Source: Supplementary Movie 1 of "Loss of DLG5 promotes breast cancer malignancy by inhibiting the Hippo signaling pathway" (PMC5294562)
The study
The authors lower DLG5 with lentiviral shRNA in human breast lines MCF10A and MCF7, or overexpress it in MDA-MB-231, and compare each with negative control (NC) cells for growth, polarity, movement and Hippo/YAP signalling.

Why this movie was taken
It is one of two live-imaging movies of MCF7 cultures, one presumably NC and the other MCF7-shDLG5. The caption does not say which is which; the order in the legends (NC first) suggests this is NC, but that is unsure. Unlabelled cells on a flat dish are seen in grey-scale transmitted light (phase-contrast appearance); there is no fluorescent marker. Single panel, one field. The printed clock runs from 0 to 48 h over 97 frames, so about 30 min per frame. Scale bar 100 µm (top right). The printed text appears upside down, so the image is probably flipped vertically.

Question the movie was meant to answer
How do the number, coverage, shape and movement of MCF7 cells in this culture change over two days, for comparison with the companion movie?

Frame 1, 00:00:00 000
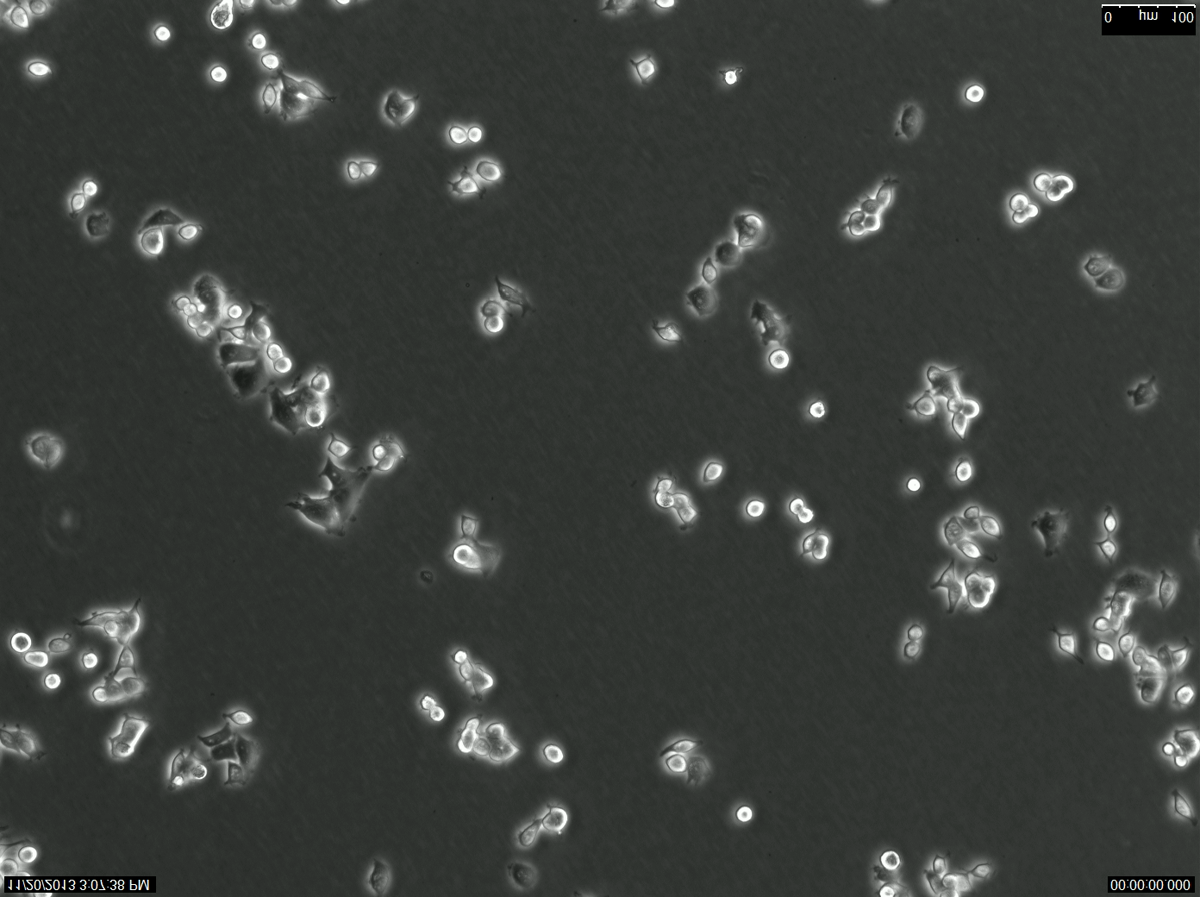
MCF7 cells are luminal breast cancer cells that keep much of their epithelial character: in other work they join through E-cadherin junctions, grow as cohesive islands, migrate little as single cells, and typically double in roughly one to one and a half days. DLG5 is a scaffold protein linked to cell junctions and polarity, and the study asks whether losing it alters shape, movement and growth, the last perhaps through Hippo signalling, which restrains YAP when cells are crowded and attached to each other. This culture is probably the negative control, but neither DLG5 nor YAP can be seen here.

At the start the cells are sparse and only partly spread, as expected soon after plating, though the time since seeding is not given. Many are still compact and round, so they refract strongly and carry bright halos; others have flattened into thin, dark sheets with pointed protrusions gripping the dish. Some of the round cells could instead be in mitosis or dying, which one frame cannot settle. Most cells already touch a neighbour, in pairs, small clusters and one broken chain of flat and round cells, so some contacts exist, but wide bare substrate leaves most cell edges free to spread, move and divide into.

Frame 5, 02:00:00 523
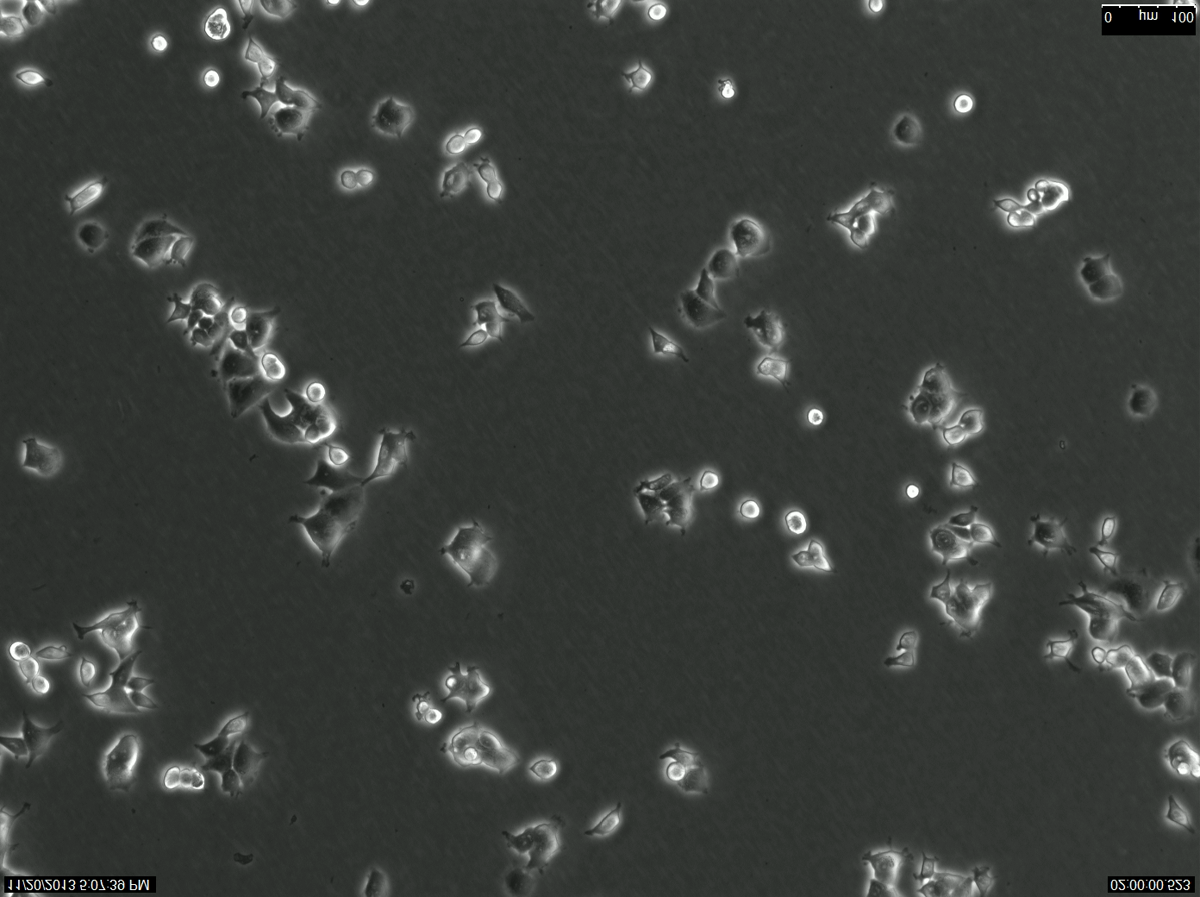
The MCF7 cells are settling onto the dish: many that were round and bright two hours ago have flattened and put out pointed protrusions, probably as integrin adhesions mature and actin pushes the edge outward. Touching cells flatten together. A rounded cluster beside a spread cell becomes one low, continuous patch by about 1.5 h, with its internal borders harder to see, consistent with growing cell-cell adhesion, though junctions themselves are not visible.

Some round cells were indeed in mitosis. One near the long right-hand group rounds up at about 1 h, is a doublet by 1.5 h and has begun to flatten by 2 h; a round cell below a spread neighbour near mid-field, already round at 0 h, is a doublet at 1.5 h and flattening by 2 h. Division has therefore started while coverage is still low. Several other cells stay small and round throughout, so they may be poorly attached, dying or still to divide. Most spread cells rework their edges yet travel little, and wide bare substrate remains.

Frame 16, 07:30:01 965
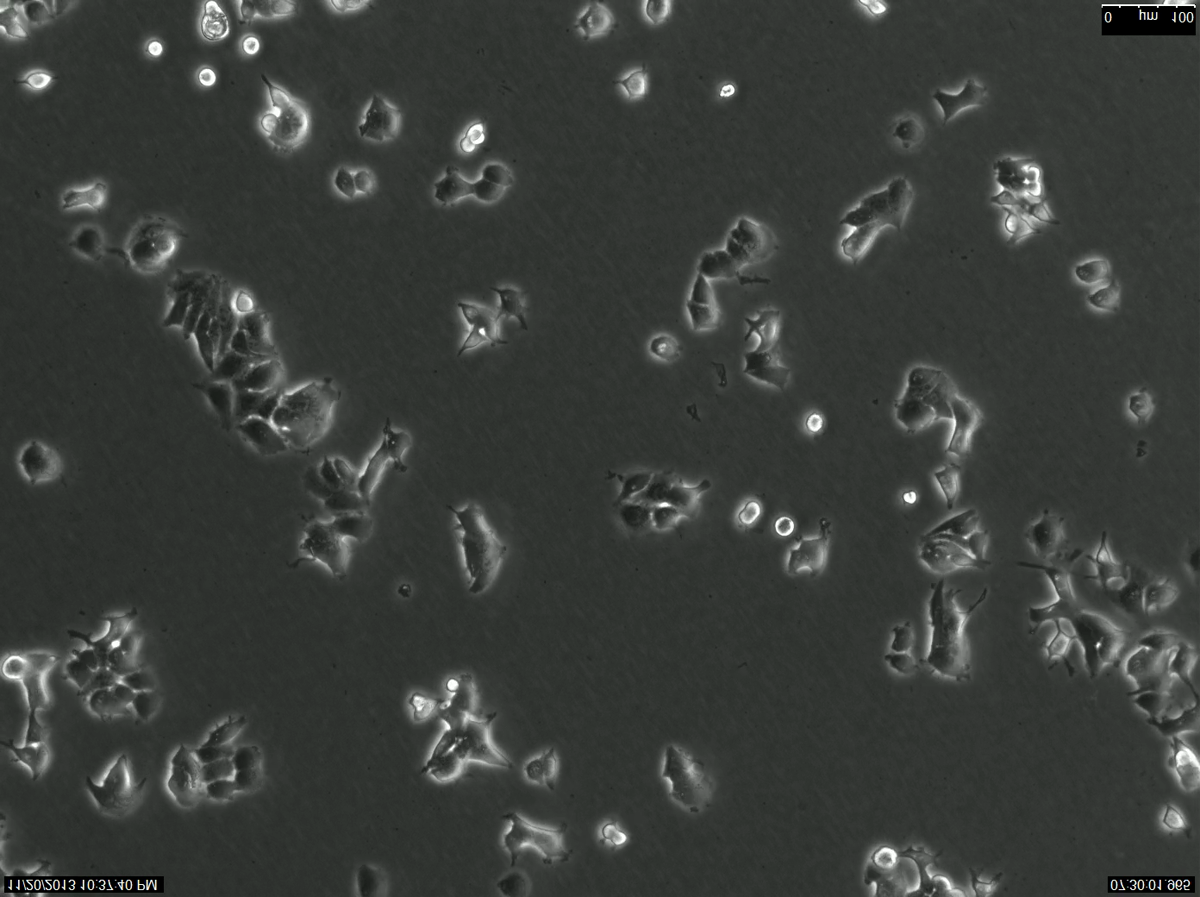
The MCF7 cells are now assembling epithelial islands, mainly by spreading and crawling short distances into neighbours. The broken chain on the left becomes a packed sheet by about 5 h, most of its bright round cells flattening between their neighbours. Below mid-field, two clusters join by 3 h, and a string of bright round bodies at lower left at 2–2.5 h is absorbed into the adjacent group by 5.5 h. These contacts then persist, which fits cadherin adhesion, probably with actin and myosin drawing the borders together. Not every group compacts: one patch on the right stretches into a long, spiked shape, still pulling on free substrate.

Division continues. In the upper-central chain a middle cell is round at 4 h, a doublet at 4.5 h and flat by 5.5 h; the lowest cell rounds up at 6 h and is two flat cells by 7.5 h. The same lower-left group has a round cell at 4 h and a doublet at 4.5 h. An isolated round cell near the top is a doublet at 3 h, flattens by about 5 h and grows pointed protrusions, so it was in mitosis and needed no neighbour to divide. Others remain round. Much bare dish remains, so crowding probably restrains YAP little, except perhaps inside islands.

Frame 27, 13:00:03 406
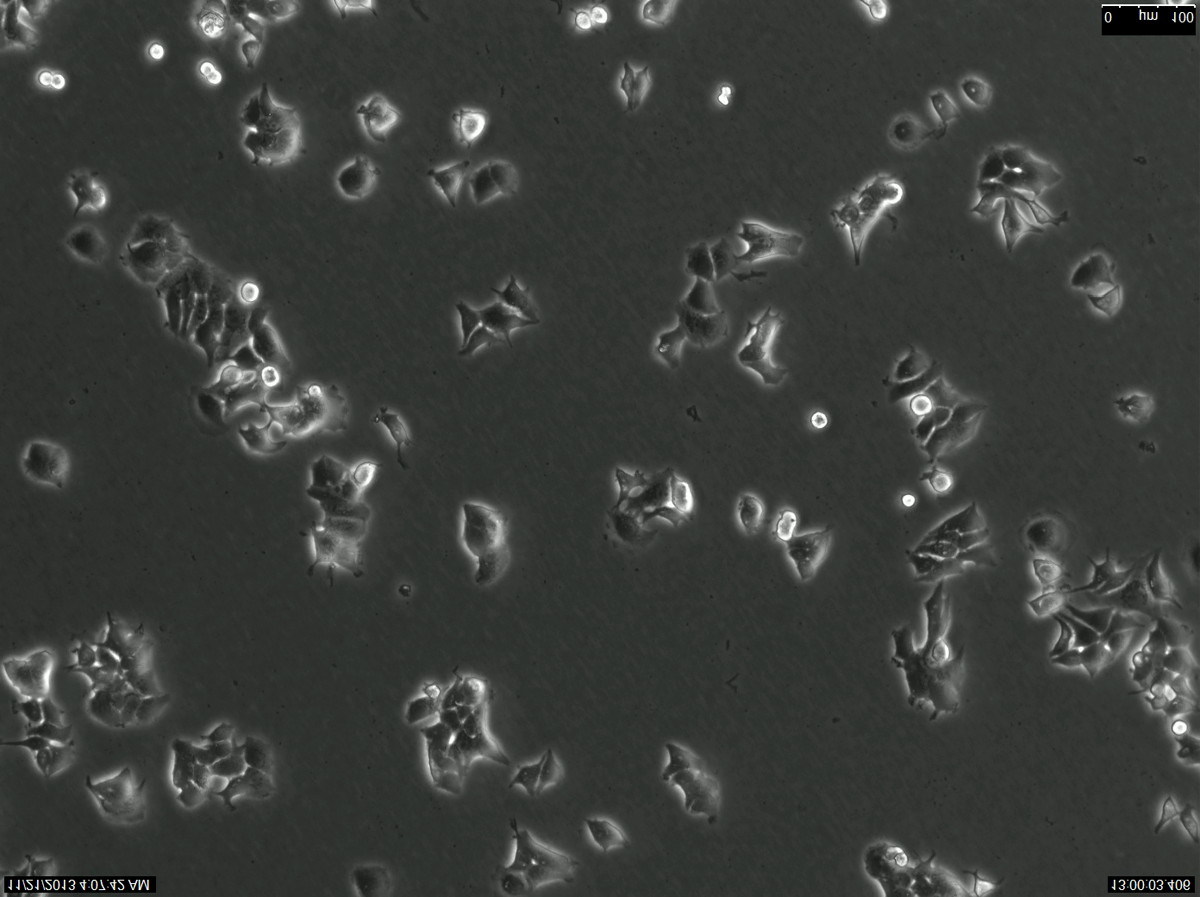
The MCF7 islands are still growing, but they behave as dynamic assemblies that remodel their contacts. The lower-centre cluster draws its cells into a compact sheet by about 11–12 h, though one bright cell and a spike remain, while a bright clump at upper right flattens into a fan of cells. The left chain meets the cells above it by about 10.5 h, yet its lower end loosens: from 10 to 13 h cells there retract, round up and show bright borders. Just below it, an arm of cells parts at 11.5 h, leaving its tip cell alone as its partner rounds up into bright lobes against the group. So contacts persist less uniformly than I implied; contraction or mitotic rounding probably outpulls some junctions.

The isolated cell near the top that divided at 3 h is now two separate cells, apart from about 11.5 h. Rounding at the lower-right group at 9–10 h, followed by flattening by 11 h, also fits mitosis, although daughters are hard to pair. One chain cell stays round from 10 to 13 h, which is long for normal mitosis, so delayed division, poor attachment or death are possible. Ample bare substrate still favours spreading and proliferation.

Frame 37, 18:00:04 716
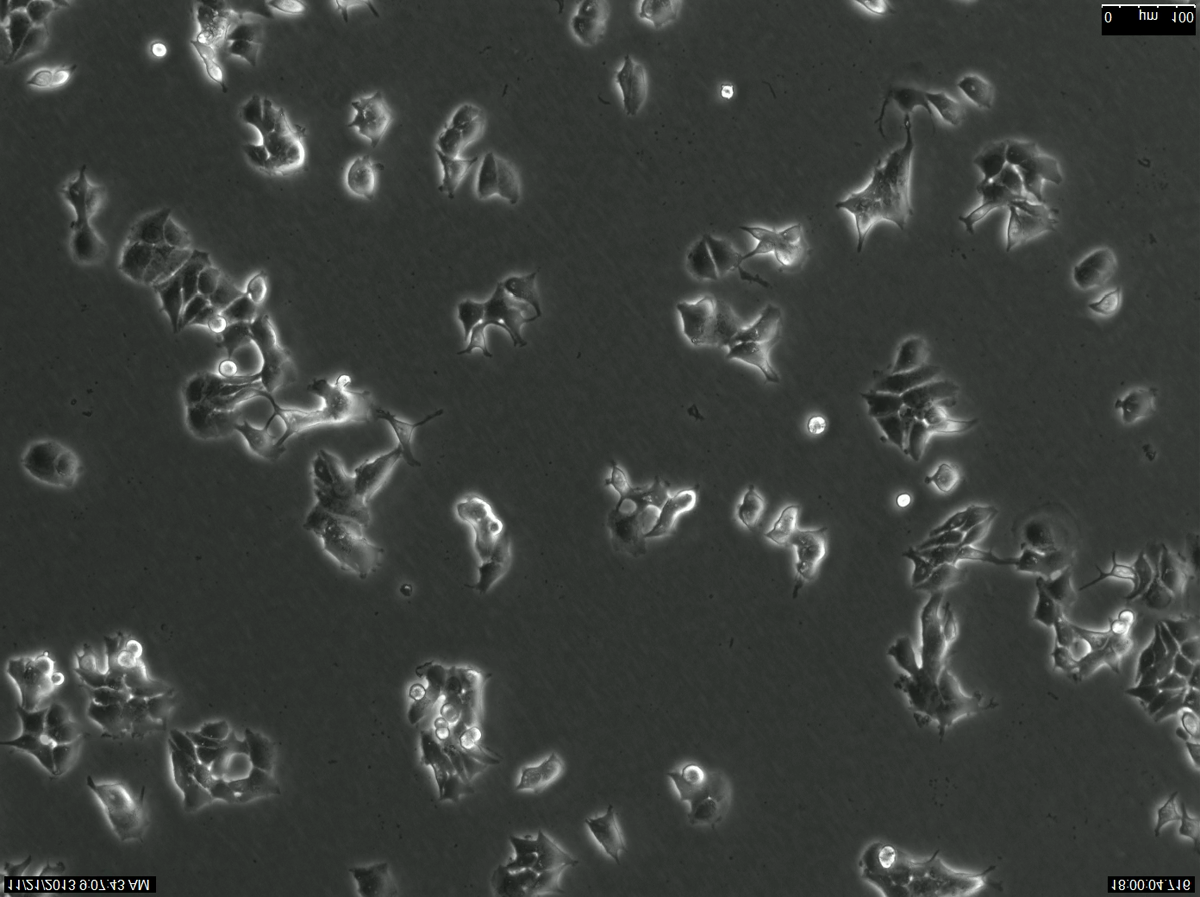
The MCF7 islands are joining up through exploratory bridges, and their contacts prove reversible. The tip cell left alone earlier puts out long processes, while the once-round cell on the group below flattens and stretches toward it, so they touch again by about 15.5 h. At upper right, an elongated patch sends a thin arm to the cells above by 16–16.5 h. Near the centre, a column parts and its lower half joins the patch beside it. Within the left chain, a gap is clear by 14 h and a second opens just above it by 15.5–16 h, both bordered by stretched cells and thin strands; actomyosin tension probably pulls against adhesions that still hold at their edges.

Mitosis continues. The chain's top cell rounds at 14–14.5 h and is replaced by flat cells with a new border by 15.5 h, and a lower-right cell goes from round at 14 h to doublet at 14.5 h. A chain cell round since about 11 h has a second round cell beside it at 16 h; at 16.5 h two small spheres lie there, then flatten. One of the two probably divided, but which is unclear, so the long rounding need not have been a slow mitosis. Substrate is still plentiful.

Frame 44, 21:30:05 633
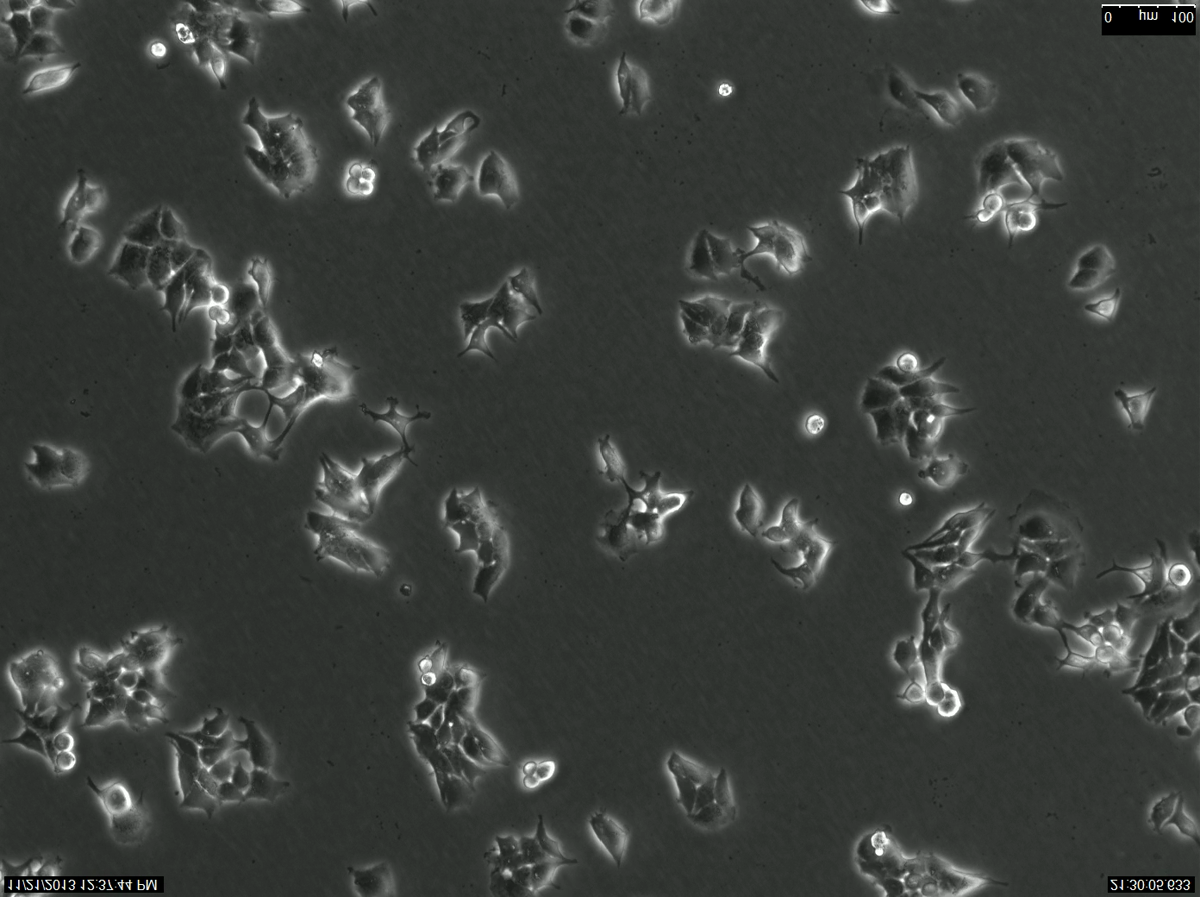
The MCF7 culture is proliferating at many sites at once while its islands spread and re-form contacts. The clearest division is at lower centre: a round cell resting on a flat neighbour is a doublet by 18.5 h, has flattened by 20 h, and the patch now shows several distinct cells. By 21.5 h rounded doublets sit in the left chain, on the lower-left group and at the base of the right-hand column, so probably more daughters are about to respread.

Two isolated bodies, near the top and at lower centre, round up and break into three or four bright lobes by 21.5 h. Each was a doublet in the first 1.5 h whose halves stayed side by side, so two sisters dividing nearly together, about 20 h after their own birth, is the simplest reading. Multipolar mitosis after failed cytokinesis is the alternative, mainly for the top one, whose border had faded; in other work most polyploid MCF7 cells made that way divided multipolarly (PMC6721694).

The upper-right bridge was short-lived: its arm thins and is gone by 19 h, and that patch compacts, probably by contraction. A lone cell below the right-central island barely touches it at 21.5 h, and a cleft opens between the two halves of the patch below the chain. The chain's upper gap fills with cells while the lower one persists, suggesting tension balanced by adhesion.

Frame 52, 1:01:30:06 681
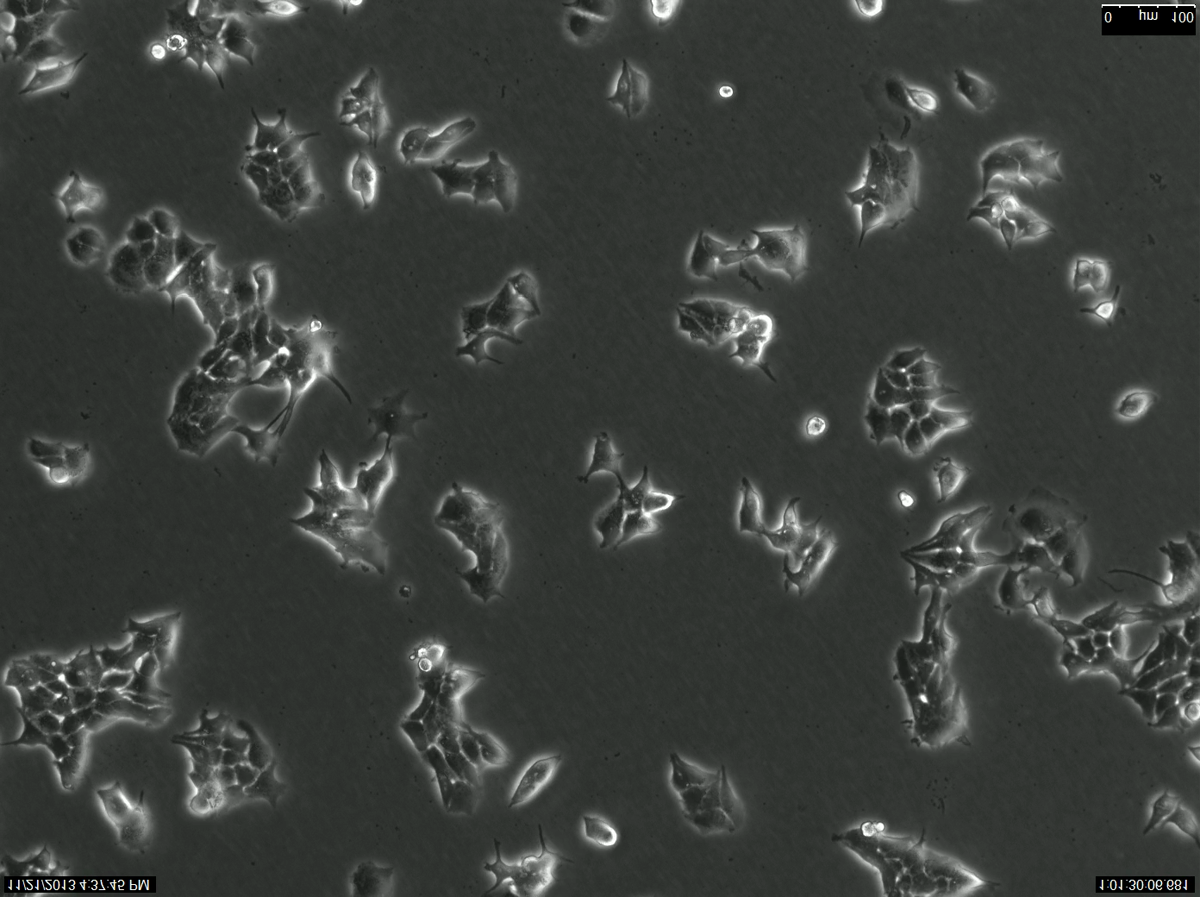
The MCF7 islands are now growing largely from within, as cells divide and daughters rebuild a sheet with their neighbours. A round cell at the far right edge is a doublet at 22 h and flat by 23 h, so respreading takes about an hour. The round doublets at the base of the right-hand column likewise sink into a broad patch, closing a small gap by 25 h. The right-central island rounds up cells and becomes notched at 23–24 h, then refills with smaller, tightly packed cells by 25.5 h; probably mitotic cortical tension loosened contacts that daughters then re-formed. The lone cell below it stays separate.

Fusion continues too: the lower-left groups form one sheet by 23.5 h, and the cleft below the chain closes at its base after cells there round and respread. The chain's gap remains open and loses the strand that crossed it.

Both lobed bodies attached and became spindle-shaped, which makes death unlikely. The top one keeps a furrowed outline, so it is probably several daughters lying tightly together. The lower-centre one shows no clear inner border, so close-packed daughters and failed cytokinesis both remain possible there.

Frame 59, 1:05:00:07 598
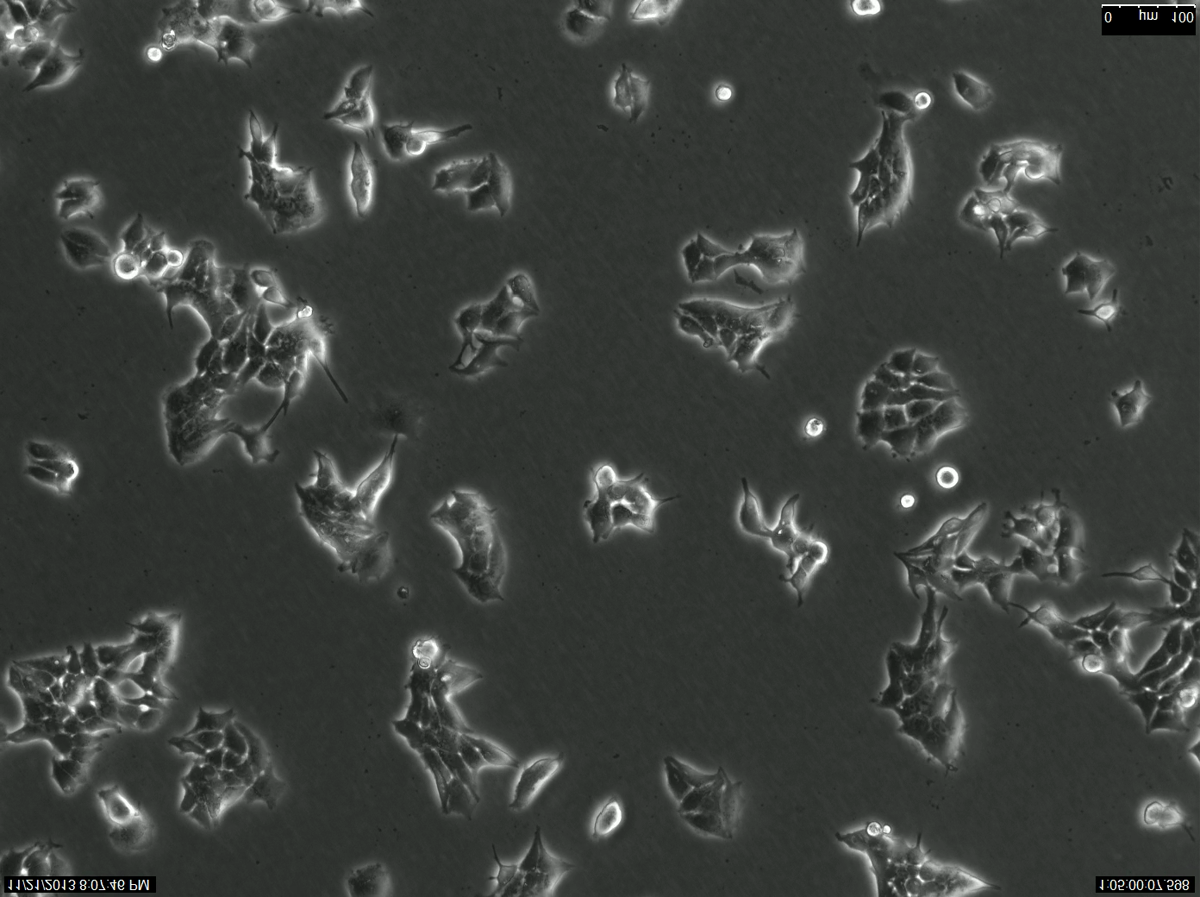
The MCF7 cells keep dividing, both inside islands and alone. An isolated cell beside the upper-left chain is flat at 27 h, a rounded doublet at 28 h and has respread by 29 h. In the chain, one doublet at 26 h flattens by 26.5 h, and a neighbour that rounds at 26.5 h is a doublet at 27.5 h and sinks among small packed cells by 28 h, while new round cells appear at the upper end at 28.5–29 h.

The large, thin cell in the right-hand group rounds up by 28 h; by 29 h several small lobed cells occupy its place. Its size suggests polyploidy, so multipolar division is plausible, but neighbours moving in could add to the count. Just above it, the lone cell below the right-central island draws in its processes and is fully round by 28 h, staying so at 29 h; it may be entering mitosis or detaching.

The right-central island, recently notched, now has a fuller outline and close-set cells, as expected if junctions and edge tension recover after division. The central cluster draws in its outlying cell by 28 h, probably by contraction. The chain's gap persists.

